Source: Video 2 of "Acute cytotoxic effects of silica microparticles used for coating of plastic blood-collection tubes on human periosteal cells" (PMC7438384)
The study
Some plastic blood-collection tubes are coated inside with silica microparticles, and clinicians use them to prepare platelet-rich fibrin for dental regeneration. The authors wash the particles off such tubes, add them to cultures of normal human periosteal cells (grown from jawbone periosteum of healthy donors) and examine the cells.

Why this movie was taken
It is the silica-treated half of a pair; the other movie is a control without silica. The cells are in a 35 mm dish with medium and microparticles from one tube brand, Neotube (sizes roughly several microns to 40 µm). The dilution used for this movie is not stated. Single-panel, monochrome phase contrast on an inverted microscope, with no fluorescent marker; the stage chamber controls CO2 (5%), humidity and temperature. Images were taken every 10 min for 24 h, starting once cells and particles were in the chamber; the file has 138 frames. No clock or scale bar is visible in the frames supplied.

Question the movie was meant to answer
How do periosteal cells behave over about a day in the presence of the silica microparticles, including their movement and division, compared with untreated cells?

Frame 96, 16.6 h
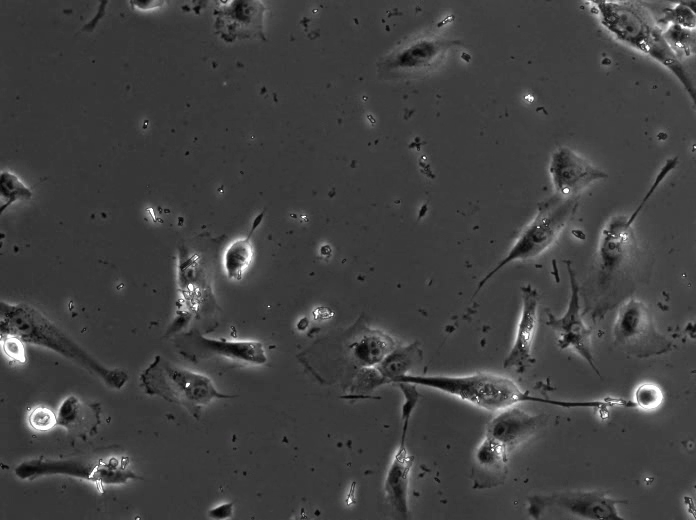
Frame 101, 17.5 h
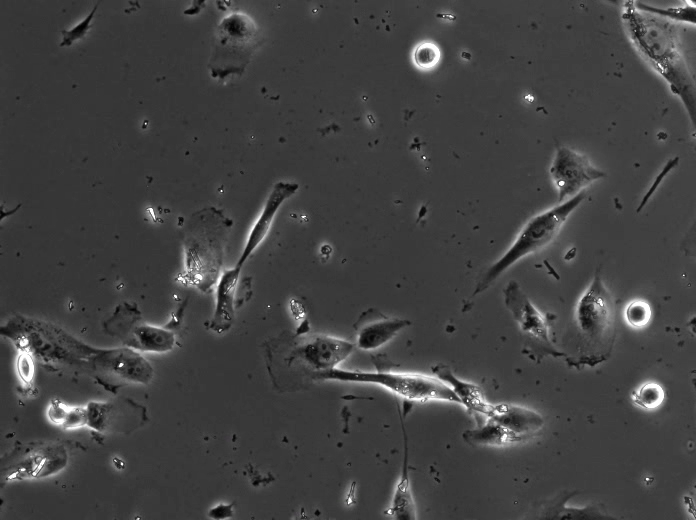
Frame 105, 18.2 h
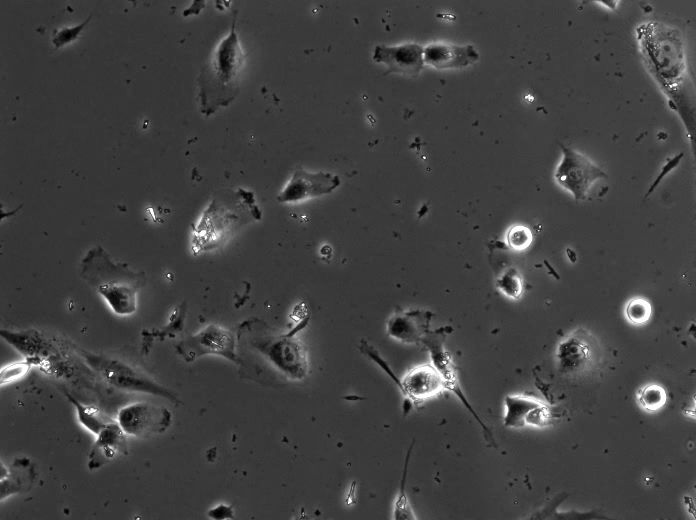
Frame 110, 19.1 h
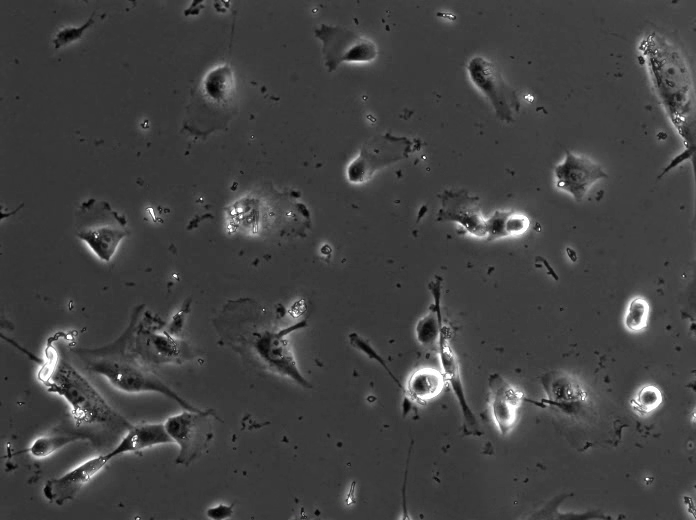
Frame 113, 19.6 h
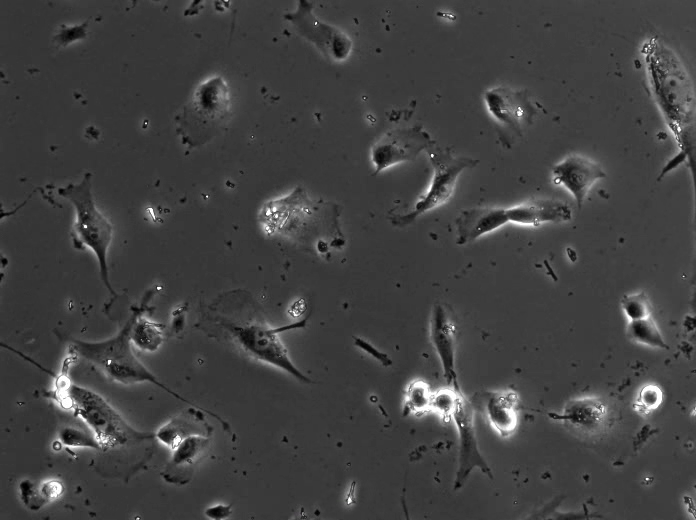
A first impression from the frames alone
Long-lasting rounded cells accumulate late. Frames: before about 14 h most bright spheres cleave or respread quickly. At 21.9-22.4 h five rounded bodies are visible together: upper left, left edge, on the lower-left branched cell, beside the tall cell and lower right. Several outlast the usual pace; the upper-left one is still single after 2.5 h at the end. Other late cells still divide normally (19.3-19.6 and 23.6 h), so there is no general block. Inference: a time-dependent lengthening of mitosis or rising stress, from accumulating particle load, repeated illumination, medium change or chance. The control reading found only one cell near 2.3 h and none as long as six.

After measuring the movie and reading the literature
Cell divisions slow late in both movies
In the silica movie all 8 early divisions split within 20 minutes of rounding while 6 of 9 late ones took 40 to 110 minutes, and because 10 of 13 late divisions in the silica-free control also took 40 minutes or more, time under the microscope is a likelier cause than silica, though this was not tested.

The limits come first. There is one movie per condition, only two early divisions in the control, one unblinded scorer, and no record of light, temperature or evaporation. The cause is therefore untested.

A cell about to divide rounds into a bright sphere, then cleaves. The first reader saw spheres lingering late in the silica movie. The pixels bear this out. A ring-template detector finds few clean spheres before frame 85 and many after, in both movies. Scored cell by cell, 8 of 8 early silica divisions cleaved within 1-2 frames of rounding, and 6 of 9 late ones took 4-11 frames. One late sphere was unresolved after at least 14 frames. One stayed round about 36 frames and flattened again as a single body.

Two of the five bodies seen together are not clean mitotic spheres, and the late divisions called normal were themselves slow, at 10 and 5 frames. An early long-lived bright cell is a crawling humped cell, not a counterexample. A bright body at frames 80-91 is a possible one: counting it as an early long rounding weakens the silica trend to p=0.054.

In the control, 2 of 2 early divisions took 2 frames and 10 of 13 late ones took at least 4, with cases of 7 and 13. That largely meets the reader's own refutation condition for a silica-specific reading. Visible particles did not predict delay: late cells with and without them lingered alike (p=0.92, five each, by eye). Silica may add something: durations keep rising within its late events (rho 0.72, against 0.15 in control) and six frames or more occurs in 5/12 against 2/14. But Fisher p is 0.19, and the log-rank p moves between 0.05 and 0.23 with inclusion choices. Sampling, focus and drift do not explain the lengthening.

The likeliest explanation, at about 60%, is slow deterioration of mitotic timing on the stage. The nearest paper opened, PMC10620154, shows that cells entering mitosis later during strongly lit imaging take longer; PMC12738901 uses rounding time as a stress readout and warns that other conditions can mimic light. What remains new is only the cell type and setting.

The source paper says division seemed suppressed under silica and neither counts nor times it. Fig 5 shows round cells in both arms; Figs 1 and 4 do not address timing. The practical point is a caution: slow late divisions in these two movies should not by themselves be read as silica toxicity. Blinded timing of the authors' replicate movies, an unilluminated field fixed at 22 h, and inert beads would decide.

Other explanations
1. Silica slows mitosis on top of the shared trend. For: 5/12 versus 2/14 at >=6 frames; continued late trend in silica only; the 36-frame cell bore particles. Against: Fisher p=0.19; log-rank 0.05-0.23 depending on inclusion; no relation to visible particles (10 late cells classed by eye). Dissolved or invisible material untested. About 25%.
2. Dying or detached bodies rather than mitoses. For: the blebbing left-edge body, the f80-91 silica body and a control cell that became a solid bright ball at f116. Against: 9 of 12 scored late silica roundings cleave, and the 36-frame cell respreads. No death or DNA marker. Explains some bright bodies only; about 5% as the main cause.
3. More divisions late, by chance or partial synchrony, without lengthening. Round counts rise in both, but durations also lengthen. Contributes; about 7% as sole cause.
4. Changed frame interval. Motion per frame and difference ratios steady. About 3%.

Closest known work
Nearest: PMC10620154 (opened). RPE1 cells in fluorescence imaging: mitosis about 20 min in low light, and under high light longer the later a cell enters. Same time-on-stage relation; differs in proven light dependence, fluorescence and cell type. Left as new here: only that human periosteal cells in phase contrast, with and without silica, show a similar pattern.
PMC12738901 PhotoFiTT (opened): label-free rounding-to-division time rises from 20-30 to 50-55 min with light; warns that temperature and media can do the same.
PMC10464468 (read_paper returned no passages; abstract): amorphous silica nanoparticles cause cytokinesis failure and multinucleation; related to the one undivided cell.
PMC2009059 (listing only): hypertonic medium halts mitosis.
PMC9107555 (listing only): silica microparticles from blood-collection tubes on HL60 cells.

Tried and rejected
Contour-based detector missed particle-laden and touching cells; replaced by a ring template. Visible particle contact as cause: no relation by eye in small numbers, so not supported rather than excluded. Interval change, frozen frames, drift and focus: not found. Silica-only effect: not supported, because the control lengthens too. Sensitivity checks that weakened the reading: including the f80-91 silica body (p=0.054), adding two control non-cleaving roundings (p=0.17) and dropping the 36-frame cell (p=0.23) for the silica excess. Transient retractions not scored. Scoring was asymmetric at edges: silica events at onsets f92 and f124 (left-edge cell) were cut by the frame but scored because cleavage was visible; leaving them out changes little. One division (onset f103, scored 5) has a cleft uncertain by about a frame.

